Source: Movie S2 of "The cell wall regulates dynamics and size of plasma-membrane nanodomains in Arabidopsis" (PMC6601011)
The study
The authors image fluorescently tagged plasma-membrane proteins in living hypocotyl epidermal cells of 5-day-old Arabidopsis thaliana seedlings, and track single particles to ask what influences their movement and organisation in the membrane.

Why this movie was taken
It compares particles in mock-treated seedlings with those after drugs that depolymerise the cytoskeleton. Total internal reflection fluorescence (TIRF) imaging, shown in grey. Nine labelled panels. Rows, top to bottom: paGFP-LTI6b (photoactivatable GFP, 35S promoter), FLS2-GFP (pathogen receptor, own promoter), PIN3-GFP (auxin transporter, own promoter). Columns, left to right: 1 h mock; 1 h 25 µM latrunculin B (Lat B, depolymerises actin); 1 h 10 µM oryzalin (depolymerises microtubules). Grey spots are labelled particles; the magenta lines seen in the last frame are presumably the computed particle tracks. The caption also lists PIP2A-paGFP, but no panel carries that label. No clock or scale bar is visible in the frames seen; frame interval is not stated.

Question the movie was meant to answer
How do the labelled particles move in the membrane, and does this differ between proteins or between treatments?

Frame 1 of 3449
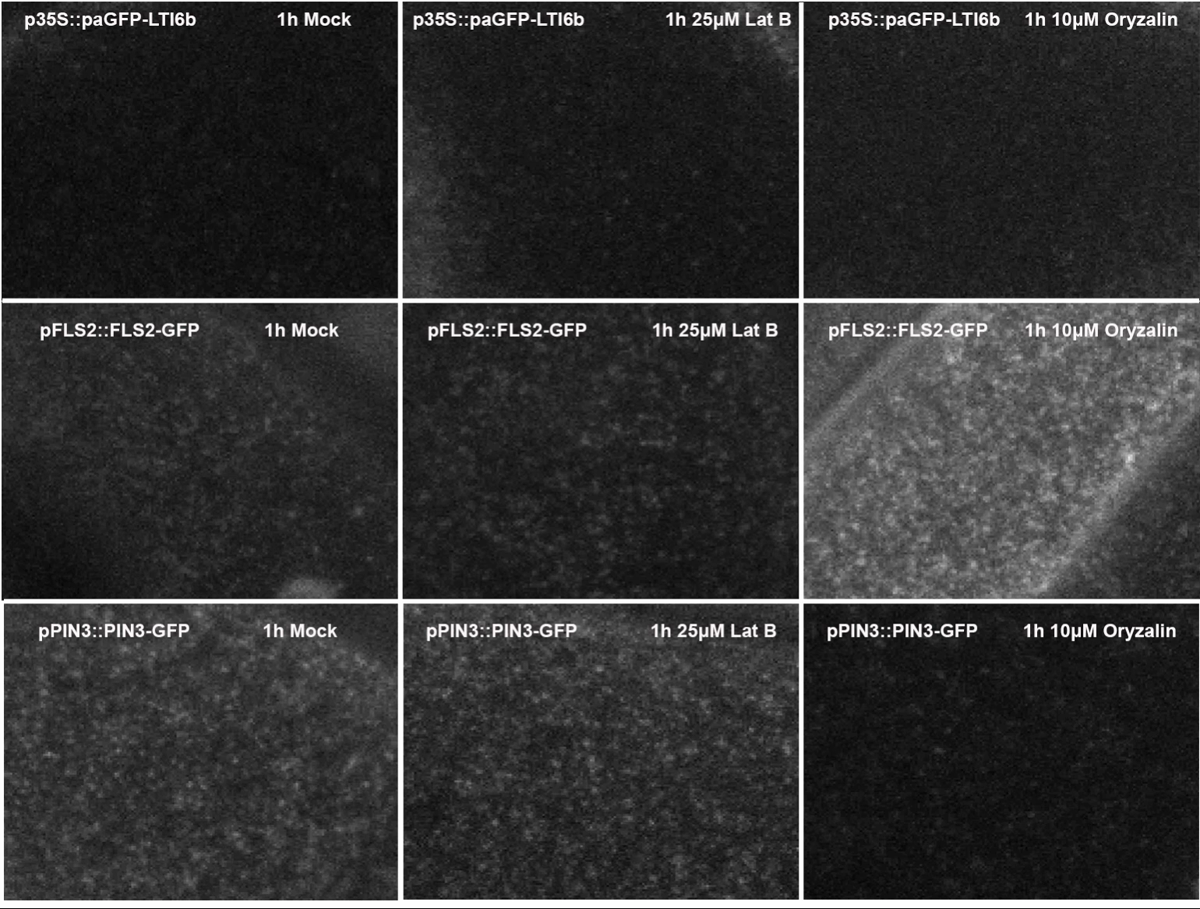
The outer plasma membrane of hypocotyl epidermal cells lies pressed between a stiff cellulose-pectin wall and a cortex of actin filaments and microtubules. Within the bilayer, proteins diffuse sideways, but either layer could hold them back. LTI6b is a small protein with two membrane spans and almost nothing outside the cell; FLS2 is a receptor kinase whose large leucine-rich-repeat ectodomain reaches toward the wall and binds bacterial flagellin; PIN3 is a multispanning auxin exporter. Lat B and oryzalin test whether the cytoskeleton corrals them: if actin or microtubules act as fences, removing them should let particles roam further.

The cells have already had an hour of treatment, so this frame is not a pre-drug baseline. FLS2 and PIN3 already sit in many discrete puncta under mock, and puncta persist with either drug, so intact actin or microtubules are not strictly required to keep them punctate. Each punctum probably holds several molecules. LTI6b shows only faint, scattered spots, probably because few paGFP molecules are activated. FLS2 looks brightest and densest in the oryzalin-treated cell, bordered by its flanks, while PIN3 is dim under oryzalin; expression, illumination angle or display scaling could explain both. Mobility cannot be judged from one frame.

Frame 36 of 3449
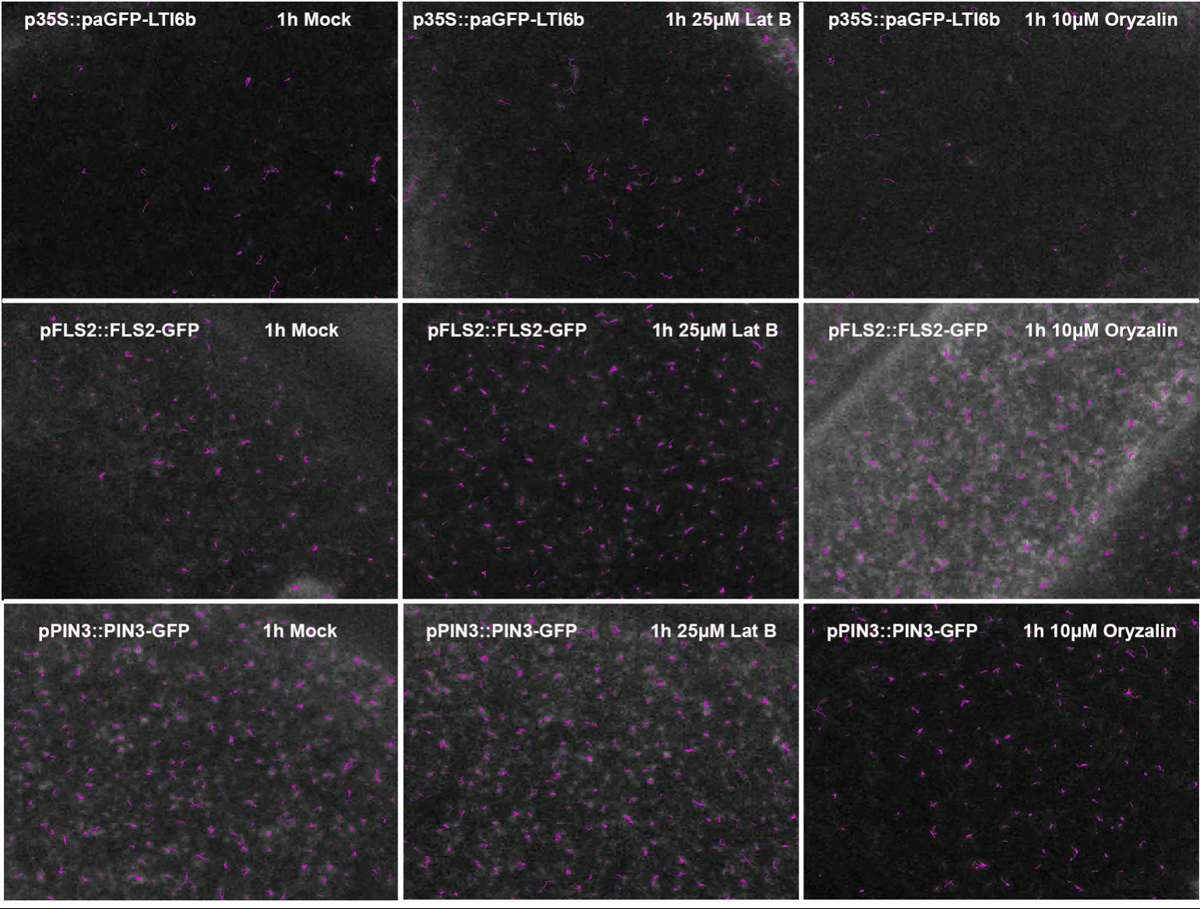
The membrane proteins are mostly jiggling within small patches rather than roaming across the cell surface. As tracks build up, FLS2 and PIN3 leave short, compact marks close to where each particle was first picked up, which argues against long motor-driven runs along filaments. LTI6b gives fewer tracks, but a few in mock and Lat B are longer and more winding, as expected if this small protein, with almost nothing outside the cell, meets less resistance.

Neither drug sets FLS2 or PIN3 free to wander widely. FLS2 tracks are the same size under Lat B as in mock, so actin loss shows no release here. Under oryzalin they are about a fifth longer, but that membrane is much brighter and more crowded, so joined neighbours could explain it. FLS2 and PIN3 tracks lean weakly toward one axis in mock and Lat B alike, so the lean cannot be put down to actin loss.

Persisting confinement points to another brake, possibly the wall or crowding and clustering in the membrane. Track counts mainly reflect how many particles can be detected, and short tracks may also end when GFP bleaches, consistent with the dimming of FLS2 under oryzalin.

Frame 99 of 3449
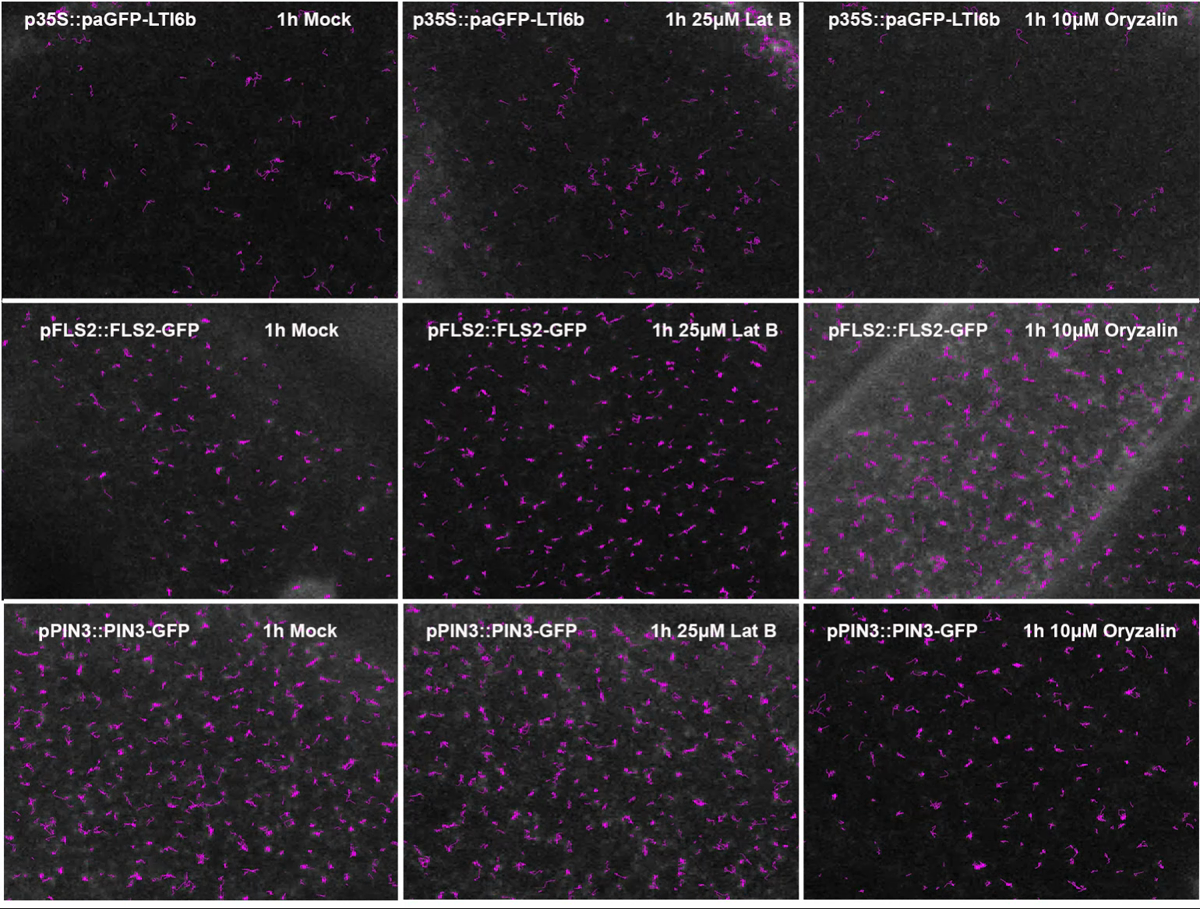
FLS2 and PIN3 are still held near where they started, even though they have now been followed almost three times longer. Most FLS2 tracks in mock and Lat B have thickened into compact knots as particles retrace the same small patch, and the two treatments give knots of the same size. Free diffusion would have kept spreading them outward, so this strengthens the case for confinement that survives loss of actin. PIN3 tracks reach somewhat further than FLS2 in mock. In other work most FLS2 was immobile on the minute scale while most LTI6b was mobile, and the cell wall was argued to restrict such proteins (PMC3865442), so it remains a likely brake here.

Under oryzalin FLS2 tracks are already about a quarter longer than in mock. That whole field is sliding slowly, so far by roughly a third of a typical track length, and it is crowded, so the extra spread cannot yet be credited to microtubule loss. Mock and Lat B fields are essentially still.

LTI6b extends into loose, winding paths, though some probably combine successive molecules. Bleaching probably explains the fading of FLS2 and PIN3, while accumulating tracks do not mean more protein is arriving.

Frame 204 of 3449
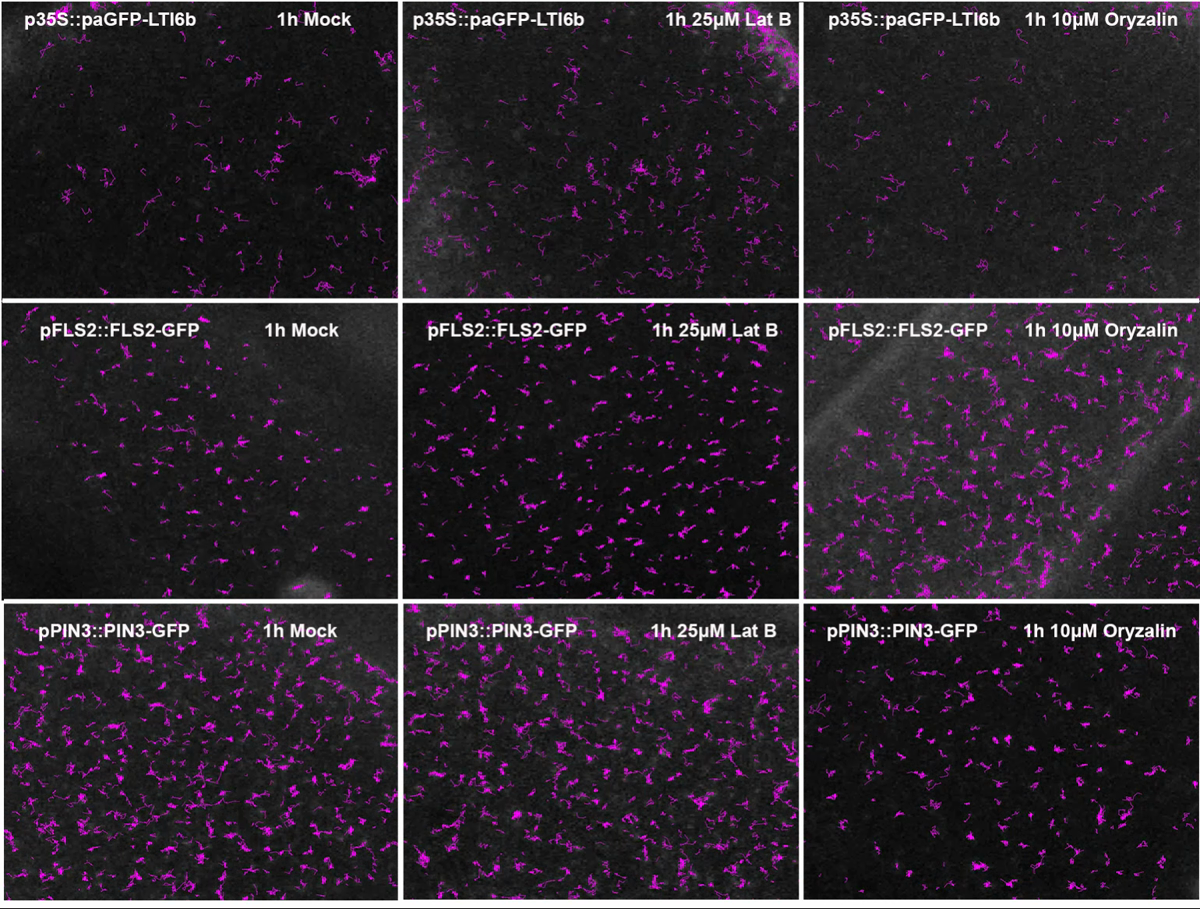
FLS2 stays tethered in mock and Lat B cells, where tracks thicken in place although observation time has doubled again. Elongated FLS2 tracks lean along one common axis in both treatments, equally strongly, while these two fields hardly drift. The lean therefore does not report receptors released by actin loss; it could be anisotropic confinement that needs no actin, or a directional bias in imaging, since weaker leans appear for PIN3 and LTI6b.

Under oryzalin, many FLS2 tracks have become ragged and branched, especially toward one flank of the cell. This field has now slid by about two thirds of a typical track length, which smears the track of even a stationary receptor, and the membrane is crowded enough for neighbours to be wrongly joined. Microtubule loss might also loosen FLS2, but this cell cannot show it. Crowding likewise limits the branching PIN3 tracks in mock and Lat B.

LTI6b continues to make open, winding tracks under all three treatments, most numerous under Lat B, with oryzalin close behind mock.

FLS2 and PIN3 keep fading, so fresh fluorescent protein, by lateral diffusion or secretion, probably arrives more slowly than GFP bleaches.

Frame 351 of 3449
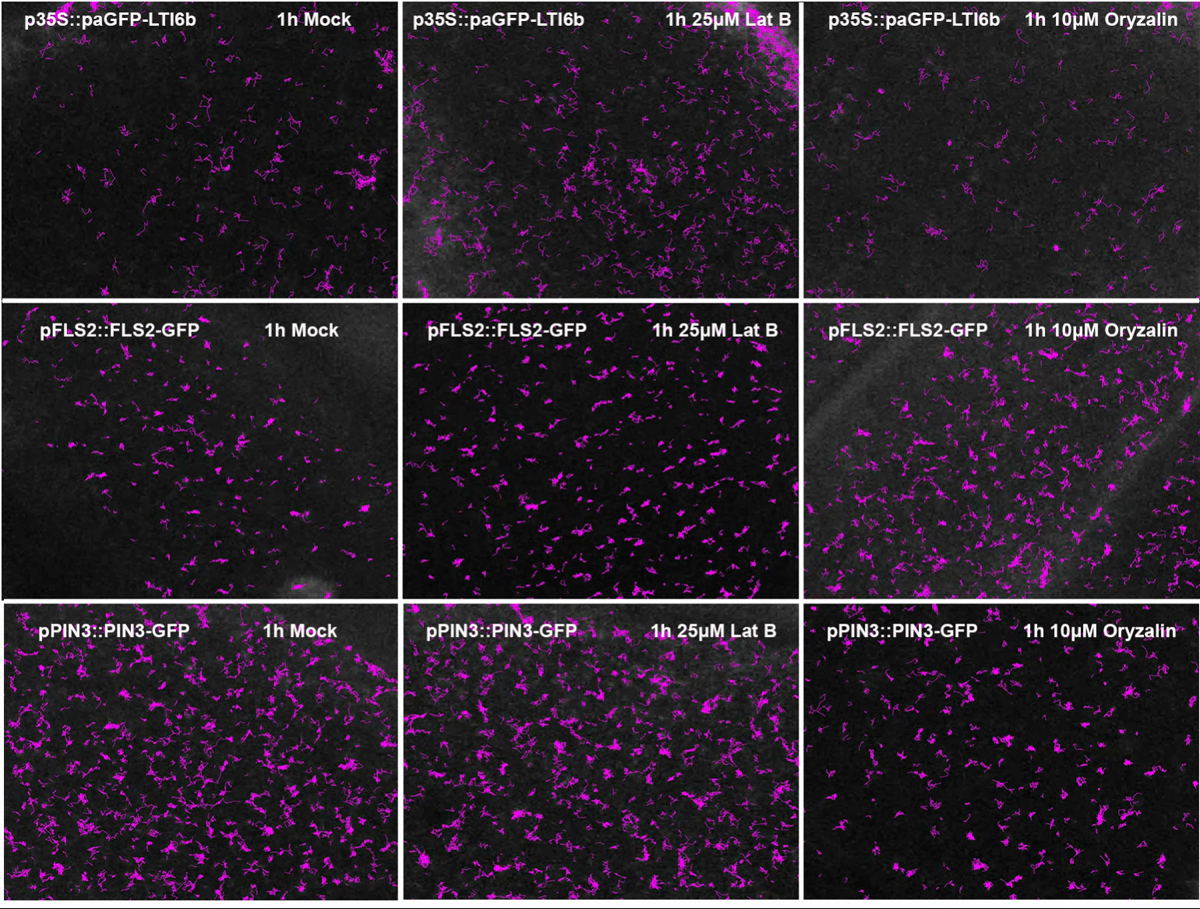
FLS2 and PIN3 remain confined while their records slow down. FLS2 in mock and Lat B still adds a third and a fifth to its tracked area, partly by filling existing knots and partly through newly detected particles, and one group in mock spreads into a short row near the flank. PIN3 under oryzalin, where particles are sparse, makes isolated, compact knots. In the crowded mock and Lat B membranes, PIN3 tracks keep filling in and touching one another, so much of the branching there probably comes from overlap between neighbours.

FLS2 under oryzalin grows only modestly, and almost stalls after about frame 240. Because that whole field has now slid by about one track length, neither the ragged tracks nor the lull can say whether microtubule loss loosens FLS2.

LTI6b behaves differently: fresh, loosely winding tracks keep appearing between older ones, most abundantly under Lat B. This fits a mobile protein whose molecules are seen briefly, probably as paGFP is activated or diffuses into view and then bleaches or is lost by the tracker. The Lat B excess reports how many molecules were detected, and does not by itself show that actin loss speeds LTI6b.

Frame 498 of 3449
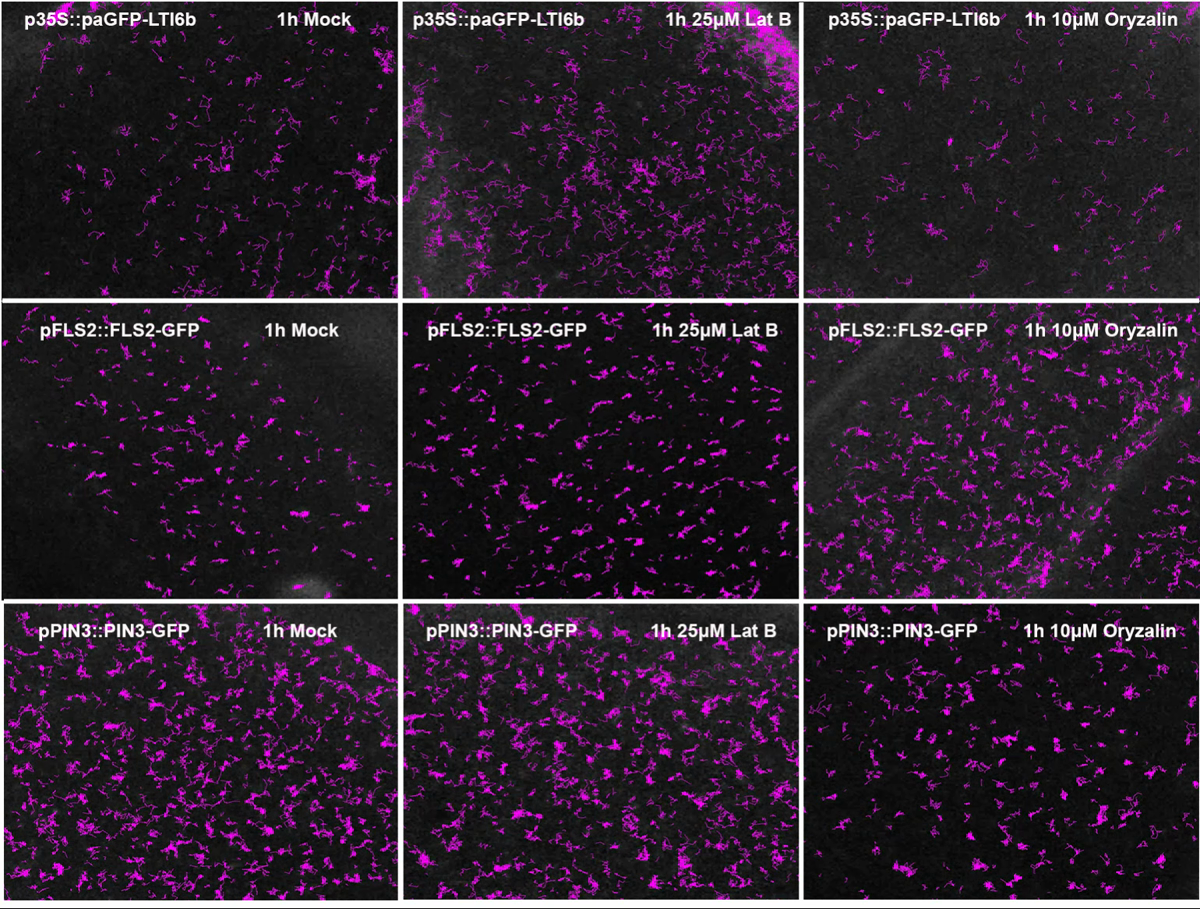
FLS2 under Lat B has slowed to small additions, about a tenth more tracked area over this interval. Its knots keep almost the same outlines, which fits lasting confinement, but bleached receptors would leave frozen tracks too, so the plateau is weak evidence.

Under oryzalin, FLS2 does the opposite: after a lull, new tracks start accumulating again at about frame 420, across the whole membrane and most densely along one flank. The diffuse glow has faded to about a third of its starting level, so single receptors were probably unmasked. The whole field also slides by most of another track length in this interval, so some new marks are probably old puncta carried to new places. Neither shows receptors set free by microtubule loss.

FLS2 in mock adds a second short row of tracks near the flank. PIN3 fills in by about a fifth in all three treatments, staying in mostly separate knots under oryzalin.

LTI6b still supplies new, loosely winding tracks, most under Lat B. Mock and oryzalin gain fewer in absolute terms. The Lat B excess still reflects detection as much as behaviour.

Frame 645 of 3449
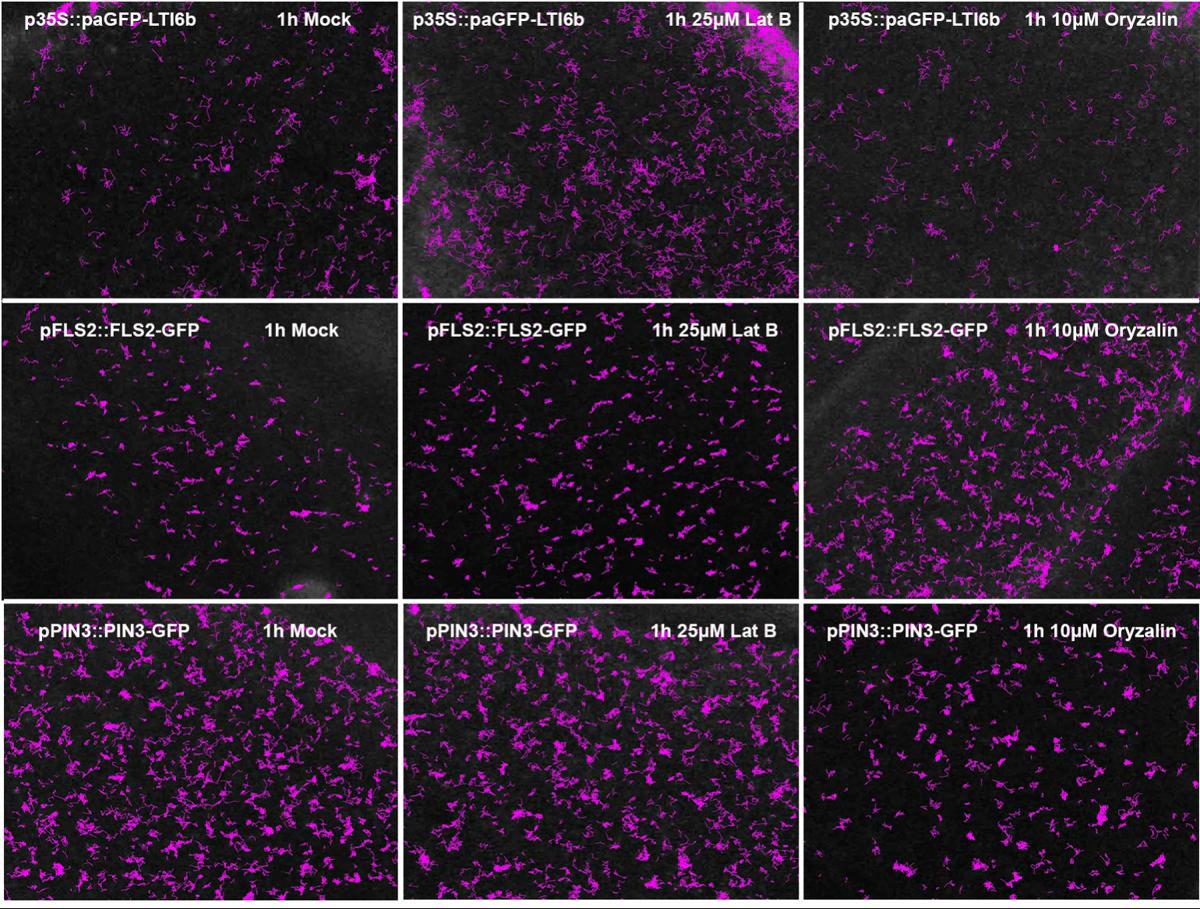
The visible PIN3 pool and the FLS2 pool in mock and Lat B are running down, while LTI6b is still being sampled. FLS2 in Lat B hardly changes and in mock adds mainly to the short rows near its flank; PIN3 gains about a tenth in each treatment. These flattening records add little new evidence for confinement, because a bleached particle and a tethered one both stop extending a track.

FLS2 under oryzalin is the exception, gaining nearly a fifth more tracked area across the membrane as well as along the flank. Its glow keeps fading, so single receptors are probably still being unmasked, while sliding of the field adds to the marks.

LTI6b under Lat B gains short, winding tracks steadily, densest along the flanks but also through the middle. In mock and oryzalin its supply falls almost to a standstill, then picks up in both at about frame 600. Two separate cells changing together, with no matching rise in FLS2 or PIN3, suggests a shared imaging step, probably stronger photoactivation of a dark paGFP reserve. Ordinary GFP on FLS2 and PIN3 is fluorescent from the start and simply runs down, so the shape of each LTI6b path, not its supply, is the evidence of its freedom.

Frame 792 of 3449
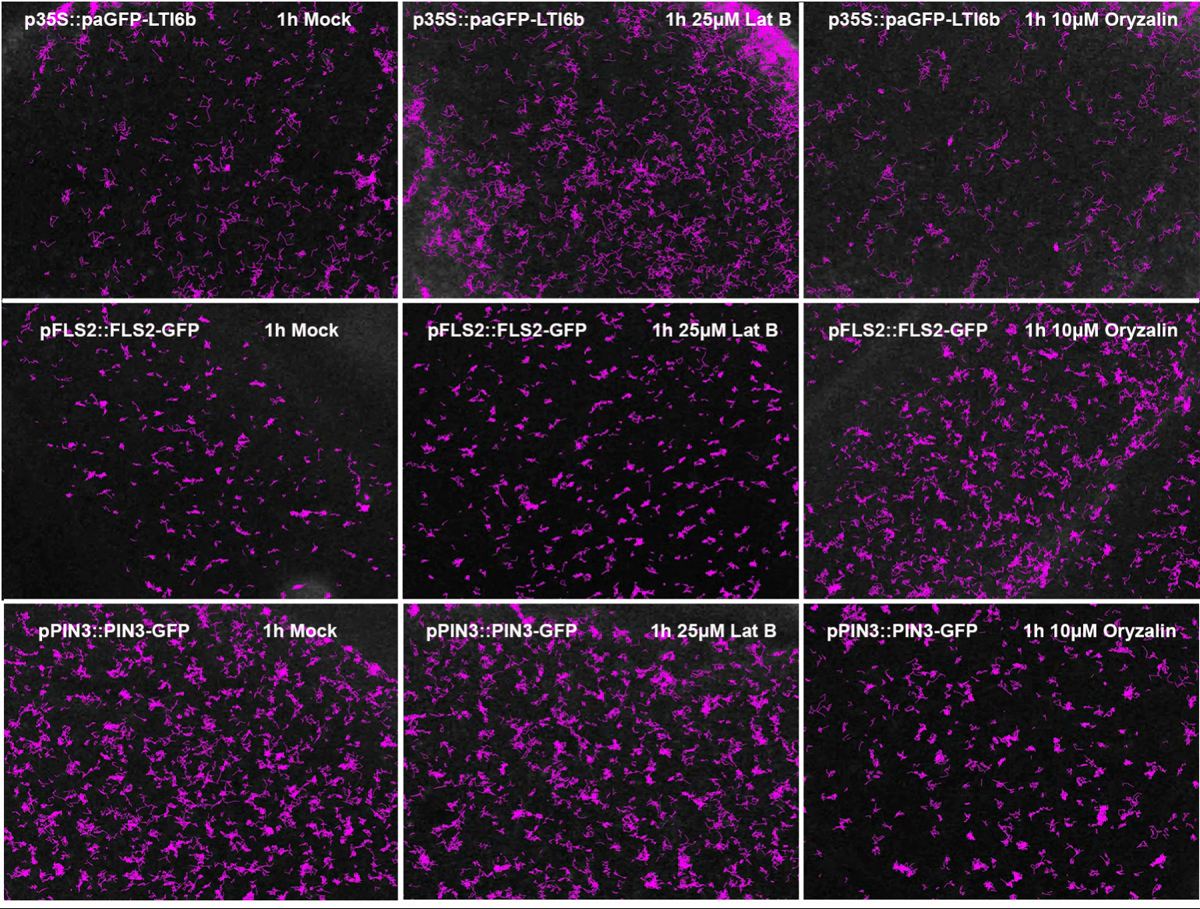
LTI6b is now being sampled briskly in all three cells. The upturn that began at about frame 600 continues in mock and oryzalin, whose tracked areas grow by more than a third and by about half in this interval; Lat B adds the most in absolute terms, at an unchanged rate, along its flanks and through the middle. Many new paths in all three cells are thin and winding and lie apart from older ones, as expected of a mobile protein without strong preferred docking sites, although the growing overlap makes individual paths harder to judge. The jump in supply probably reflects more paGFP being activated; it does not show that LTI6b moves faster, so the drug comparison for LTI6b remains open.

FLS2 in mock and Lat B keeps the same knots, FLS2 under oryzalin adds a little more, and PIN3 gains slightly in all three treatments. With most of their GFP probably bleached, these tracks no longer test whether the proteins are held. The evidence for confinement rests on the earlier period, when the particles were still visible and retraced small patches.

